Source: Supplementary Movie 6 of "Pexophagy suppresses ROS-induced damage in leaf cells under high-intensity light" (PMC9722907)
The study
The authors use Arabidopsis plants, wild type and autophagy (atg) mutants, grown under different light intensities, and use confocal and electron microscopy to ask how leaf cells handle peroxisomes and what autophagy proteins do in this.

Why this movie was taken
It is one of a set filming the same two markers in wild type, atg2 and atg7; this one is the atg2(p1) mutant, adapted to normal white light (100 µmol m−2 s−1). The cells are leaf mesophyll. Magenta is RFP-PTS1, which marks peroxisomes. Green is ATG18a-GFP, an autophagy protein that can bind the lipid PtdIns3P. The grey image underneath appears to be bright field. Single panel, confocal, one frame every 5 s; the printed clock (min:s) runs from 00:00 to 02:25, although the legend says 200 s. Scale bar 10 µm.

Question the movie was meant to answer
Where is ATG18a-GFP relative to peroxisomes in an atg2 mutant cell, and does its position or shape around them change over time?

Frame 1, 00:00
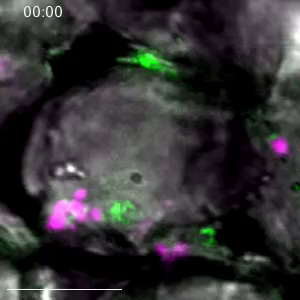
Leaf mesophyll cells rely on peroxisomes, reported here by RFP-PTS1, for photorespiration. That work generates hydrogen peroxide, and other studies show that damaged peroxisomes are removed by autophagy (pexophagy) and delivered to the vacuole. ATG18a binds PtdIns3P on the forming autophagic membrane and works with ATG2, which in other systems transfers lipid so that the membrane can grow around its cargo. This atg2 mutant therefore tests where ATG18a goes when that partner is missing, and whether it can still reach peroxisomes or change shape around them.

At the start, the central cell holds many of its peroxisomes in a tight clump about 4 µm across near its edge, consistent with the aggregation known in atg mutants, where peroxisomes escape removal. ATG18a-GFP is concentrated in an irregular, grainy patch about 2 µm wide beside the clump, over a weaker, diffuse, probably cytosolic signal. The patch neighbours the peroxisomes without enclosing them. Along the lower border, another ATG18a patch lies a few micrometres from a peroxisome pair, while a lone peroxisome in the cell to the side has a small ATG18a spot against it. The bright streak at the upper border has no peroxisome and may be squeezed cytoplasm or wall autofluorescence. One frame cannot show whether any contact is stable.

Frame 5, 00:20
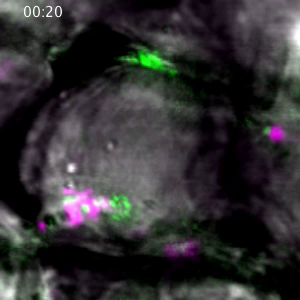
Over these 20 s, the peroxisome clump stays together while its members rearrange. Between 00:10 and 00:15 it shifts about 1 µm toward the grainy ATG18a patch, which hardly moves, so peroxisomes at the clump's near edge now touch or overlap it. The movement is probably cytoplasmic streaming, with the peroxisomes held to one another. A single small peroxisome also appears at the cell edge at 00:15, either left behind or carried into focus.

ATG18a spots also lie in gaps within the clump, clearest at 00:15 and 00:20, so ATG18a is not confined to the neighbouring patch. The patch's grains reshuffle from frame to frame, but no ATG18a ring or cup spreads around a peroxisome. This fits recruitment without membrane expansion when ATG2 is missing, although 20 s is too short to establish that. The lower-border ATG18a patch fades by 00:05, probably carried out of focus, while a small ATG18a spot sits in the notch between the peroxisome pair there from 00:05 to 00:15, so the clump is not ATG18a's only target. The lone peroxisome next door keeps an ATG18a spot on the same flank throughout, though faintly at 00:10, while it moves about 1 µm.

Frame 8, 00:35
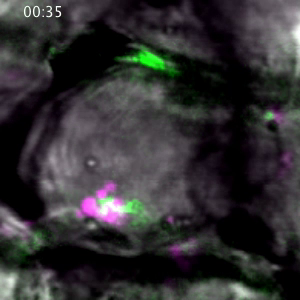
The ATG18a inside the clump now looks attached to the peroxisomes, because it travels with them. Over 15 s the clump drifts about 2 µm further from the cell edge, slowing as it goes. An elongated ATG18a spot keeps its place among the peroxisomes, then broadens and overlaps them more by 00:35. The grainy patch moves the same way but less far, so it ends up pressed against the clump. Streaming probably drives the drift, with tethering limiting how far the two separate.

The lone peroxisome next door gives cleaner evidence: it moves about 1.5 µm while its ATG18a spot stays on the same side, which chance proximity would not easily explain.

Small single peroxisomes appear at different places from 00:25 onward, perhaps one fast-moving organelle, so peroxisome transport has not generally failed. ATG18a still forms no clear cup or ring, consistent with targeting but stalled membrane growth without ATG2. The broader overlap could instead be clump rotation or stacking in depth.

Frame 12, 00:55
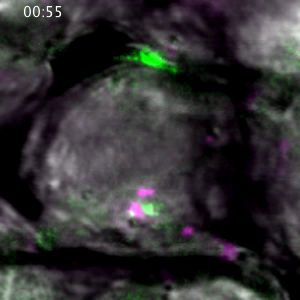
The peroxisome clump drifts about 3 µm further along the cell border and loses most of its visible members, but this is probably the cluster turning or sinking out of focus, not pexophagy. Its outer peroxisomes fade gradually from 00:40, with the largest drop between 00:50 and 00:55, and the ATG18a signal shrinks alongside them. Engulfment and vacuolar breakdown would be surprisingly fast here, and atg2 mutants are expected to block them.

ATG18a first forms an irregular arm running from among the peroxisomes into the grainy patch, so what looked like separate spot and patch may be one connected structure. At 00:40 peroxisomes curve around this arm, the reverse of a membrane cupping its cargo. By 00:55 a compact ATG18a spot lies against one remaining peroxisome, with slight overlap on that peroxisome's far side. The association survives the rearrangement, still without a clear ring.

Single peroxisomes near the lower border carry no obvious ATG18a, suggesting selective recruitment. Next door, the lone peroxisome and its ATG18a spot are both nearly gone by 00:40, as expected if they left focus together, so no separation of the two was seen.

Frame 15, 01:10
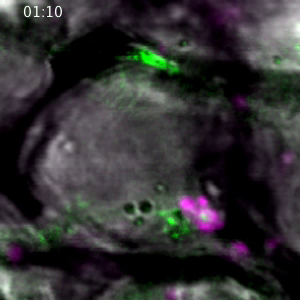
The peroxisome clump returns, so its apparent loss by 00:55 was most likely rotation or a focus change, not pexophagy. About half of the clump's visible area from 00:35 is back at 01:00 and most of it by 01:10, too fast for new peroxisomes to form. Meanwhile the group travels about one clump width along the cell edge, with the larger steps before 01:05. Streaming probably carries its members together, along with round, unlabelled bodies, perhaps lipid droplets or vesicles.

ATG18a stays with this traveling group. It overlaps the peroxisomes at 01:00, sits in a cleft between them at 01:05, and by 01:10 is a small spot with peroxisomes around it. The peroxisomes thus surround ATG18a, the reverse of engulfment, which strengthens the idea of recruitment without membrane growth in atg2, though turning of the clump could also change this arrangement.

The grainy patch follows alongside and looks looser. Its dark gaps probably mark organelles that exclude ATG18a-GFP, so its partial outlines need not be phagophores. Peroxisomes near the lower border still lack obvious ATG18a.

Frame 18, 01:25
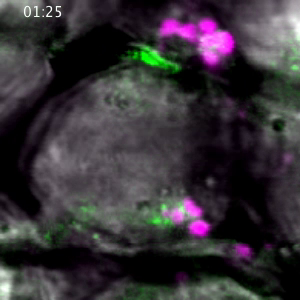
A second peroxisome cluster streams into the focal plane beyond the upper border, probably in the adjoining cell, so aggregation is not peculiar to the central cell. Only dim RFP-PTS1 is present there at 01:20, yet by 01:25 a compact clump and a short chain of peroxisomes are bright, too fast for new peroxisomes to form. The clump's pale, speckled interior suggests ATG18a overlaps its core, again without a rim around it, though bright-field texture could contribute. The neighbouring streak stays put, supporting wall signal or trapped cytoplasm over a peroxisome-bound structure.

In the central cell, the clump loosens at 01:15 and resolves into separate peroxisomes by 01:20, so its members are not fused. ATG18a does not leave the group as it opens. The central spot weakens, but a small spot lies on the upper peroxisome's edge at 01:15 and a thin streak runs between peroxisomes at 01:20. By 01:25 grains from the adjacent patch touch or overlap the nearest peroxisomes, while the outermost has none obvious. ATG18a thus seems to bind part of the group, with contacts that shift as peroxisomes rearrange or turn in depth.

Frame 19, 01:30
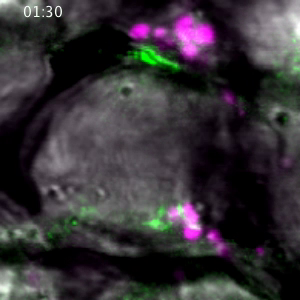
Streaming carries the neighbouring cell's peroxisome cluster along as a loose unit. Its clump moves roughly 2 µm in 5 s and the short chain ahead of it about 2.5 µm in the same direction, so the gap between them opens slightly. They pass the bright border streak, which neither follows nor changes much, so it is unlikely to be ATG18a bound to these peroxisomes. The clump's pale core moves with it, arguing against stationary bright-field texture, but it is fainter, so ATG18a there remains tentative.

In the central cell, the separated peroxisomes draw together again. A pale band now lies where the outermost peroxisome meets its neighbour, suggesting ATG18a overlap at that junction, while another overlap persists on the side facing the grainy patch. The patch stays beside the group, and still no cup or ring grows from it. Two small peroxisomes without obvious ATG18a now lie near the clump, so peroxisomes can apparently gather without a bright ATG18a spot on each one.

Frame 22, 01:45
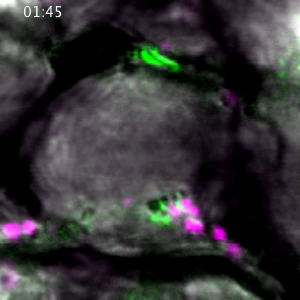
The central cell's peroxisome clump now stays almost parked while cytoplasm streams past it, so it is probably anchored, or sitting out of the main flow. Unlabelled round bodies travel several micrometres along the lower border and gather beside the clump by 01:45. ATG18a-GFP in the patch then outlines their dark profiles as an arc, which is more simply explained by exclusion from these bodies than by a phagophore growing around peroxisomes.

ATG18a still overlaps the peroxisomes facing the patch, and the pale band at the outermost peroxisome's junction persists throughout. This contact therefore lasts at least 15 s without spreading into a cup, consistent with stalled expansion in atg2. The two small peroxisomes nearby stay without obvious ATG18a, as do two that stream in along the lower border from 01:40.

The neighbouring cell's cluster speeds up, moving several micrometres by 01:35 and leaving view by 01:40. Its bright core travels with it, strengthening the case for bound ATG18a, while the border streak remains fixed.

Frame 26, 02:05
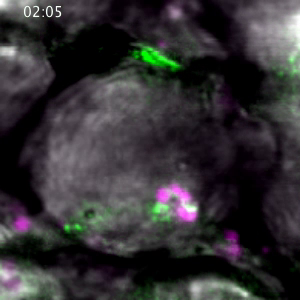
The unlabelled bodies move away from the peroxisome clump, and the ATG18a arc disappears as they leave, supporting exclusion over phagophore growth. Dark profiles still indent the patch at 01:50, but by 01:55 one lies apart from it and the patch has become a grainy spot with no curved outline.

The peroxisomes meanwhile open into an arch around a small gap, clearest from 02:00, with the patch against one foot, and the group begins to creep inward from the lower border, about 1.5 µm by 02:05. The ATG18a spot between the upper peroxisomes narrows as they draw together. The band beside the outermost peroxisome persists and brightens, so this contact has now lasted about 35 s. It remains a short stripe on one side, as expected if ATG18a is recruited without ATG2-dependent membrane expansion, though turning could explain the brightening.

Another ATG18a patch appears along the lower border at 01:55, several micrometres from the nearest bright peroxisomes, and dims by 02:05. ATG18a can therefore probably concentrate away from peroxisomes too, unless a partner lies out of focus.

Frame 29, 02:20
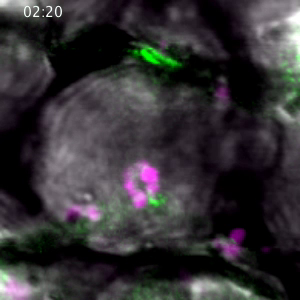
The peroxisome clump rolls past its ATG18a patch without losing contact with it. The clump creeps about 1 µm back along the border and inward until 02:15, then travels nearly 3 µm the same way in 5 s, as if a tether gave way or streaming caught it. The patch moves only about half a micrometre in that step. The large outer peroxisome seems to swing toward the top of the group, while the patch passes from one foot of the arch to its underside and then to the opposite side, as expected if the group turns over a nearly stationary patch. Shared streaming alone would not keep two things touching at such different speeds, so a physical link is plausible, though one step cannot exclude chance contact.

The arch meanwhile closes into a ring of peroxisomes around a dark centre, perhaps an unlabelled body. This is organelle packing, not a phagophore: ATG18a remains a small spot at the ring's edge, still without a cup. The ATG18a band at the outer peroxisome fades after 02:10, probably because the clump turned.

Two peroxisomes appear near the lower border by 02:15 beside a dark body and the remaining ATG18a grains, which fade by 02:20. Neither peroxisome carries a distinct spot.

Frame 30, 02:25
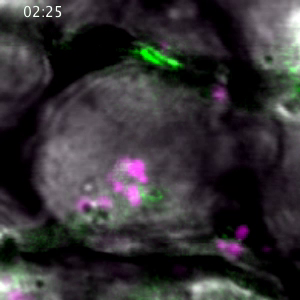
The ATG18a patch opens from a compact spot into a small irregular loop, but no bright peroxisome lies inside it. Its near end follows the lower peroxisome and still touches it, while its far end hardly moves, as if the patch were stretched between a peroxisome contact and the surrounding cytoplasm. The dark centre could be an unlabelled body that excludes ATG18a-GFP, or the loop could be an ATG18a-bearing membrane seen edge-on. One frame cannot separate these, and neither would show a phagophore closing around a peroxisome.

The peroxisome ring shifts roughly 1 µm and breaks open beside this contact, confirming that it was loose packing. The lower-border pair moves toward the clump, so streaming may bring more peroxisomes together, still without distinct ATG18a spots on the pair.

Across the movie, ATG18a repeatedly reaches part of the clump without visibly engulfing a peroxisome. In the companion wild-type movie, ATG18a instead builds a nearly complete rim around one peroxisome from about 01:40. The contrast fits stalled membrane expansion in atg2, though it rests on one filmed field of each genotype.

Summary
Mesophyll peroxisomes support photorespiration, and other work shows that damaged ones are removed by autophagy. ATG18a binds PtdIns3P on the forming membrane, which ATG2 is thought to help expand. In this atg2 cell, RFP-PTS1 peroxisomes form a loose clump with a grainy ATG18a patch beside it (00:00). The clump drifts along the cell border, with ATG18a spots among its members (00:20 to 00:35). Most members leave view by 00:55, but the group returns in steps from 01:00 and is mostly back by 01:10, so rotation or defocus is likelier than degradation. The group resolves into separate peroxisomes by 01:20, regathers, and stays nearly parked around 01:35 to 01:45 while unlabelled bodies stream past. It opens into an arch (02:00 to 02:05), then rolls back the way it came, nearly 3 µm between 02:15 and 02:20, while the ATG18a patch hardly moves yet still touches it. At 02:25 the patch forms an irregular loop containing no bright peroxisome. A second cluster streams past beyond the upper border, probably in a neighbouring cell, around 01:25. Streaming probably drives most of this movement.

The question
Largely answered for this focal plane. ATG18a-GFP lies beside, between or partly over clumped peroxisomes, and also in patches away from them. Its position and outline change as the clump moves, but I saw no cup or ring close around a peroxisome. The clearest frames are 00:55 (compact spot against a peroxisome), 01:25 (grains touching part of the group), 02:05 (patch at one foot of the arch, stripe at the other) and 02:25 (loop beside the lower peroxisome). In the companion wild-type movie, ATG18a rims one peroxisome almost completely from about 01:40; in the atg7 movie, a bright ATG18a body covers most of a peroxisome for long stretches. The partial contacts here therefore fit recruitment with stalled expansion in atg2. One optical plane cannot exclude membranes above or below, ATG18a-GFP does not outline every membrane, and one filmed field per genotype is a small comparison.

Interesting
ATG18a appears on only some peroxisomes. It stays by the clump, holds to the lone peroxisome next door while that is in focus (00:00 to 00:35), and shows briefly in the notch of the early lower-border pair (00:05 to 00:15), while later singles and pairs show no distinct spot. It may mark damaged members: in other work, aggregated atg2 peroxisomes were highly oxidized and rich in inactive catalase [PMC3986517]. Confidence is moderate for the pattern and low for the cause. Imaging a redox sensor or catalase state with ATG18a in three dimensions would test it.

The clump holds together through repeated rearrangement and rolls past its ATG18a patch without parting from it (02:15 to 02:20), suggesting loose physical tethers. Confidence is moderate for links among peroxisomes and low for a link to the patch, because one step could be chance contact. Optical tweezers, or tracking after actin disruption, would show whether they stay joined; electron tomography could reveal membrane links.

Unlabelled round bodies pass the clump, indent the ATG18a patch (around 01:45), and may fill dark spaces near peroxisomes (02:25). They could be lipid droplets, which associate with peroxisomes during oil mobilization in seedlings [PMC9105935], or vesicles. Confidence is low for identity and for any contact. A neutral-lipid dye and vacuole-membrane marker, filmed as fast z-stacks, would separate these options and show whether contacts persist.

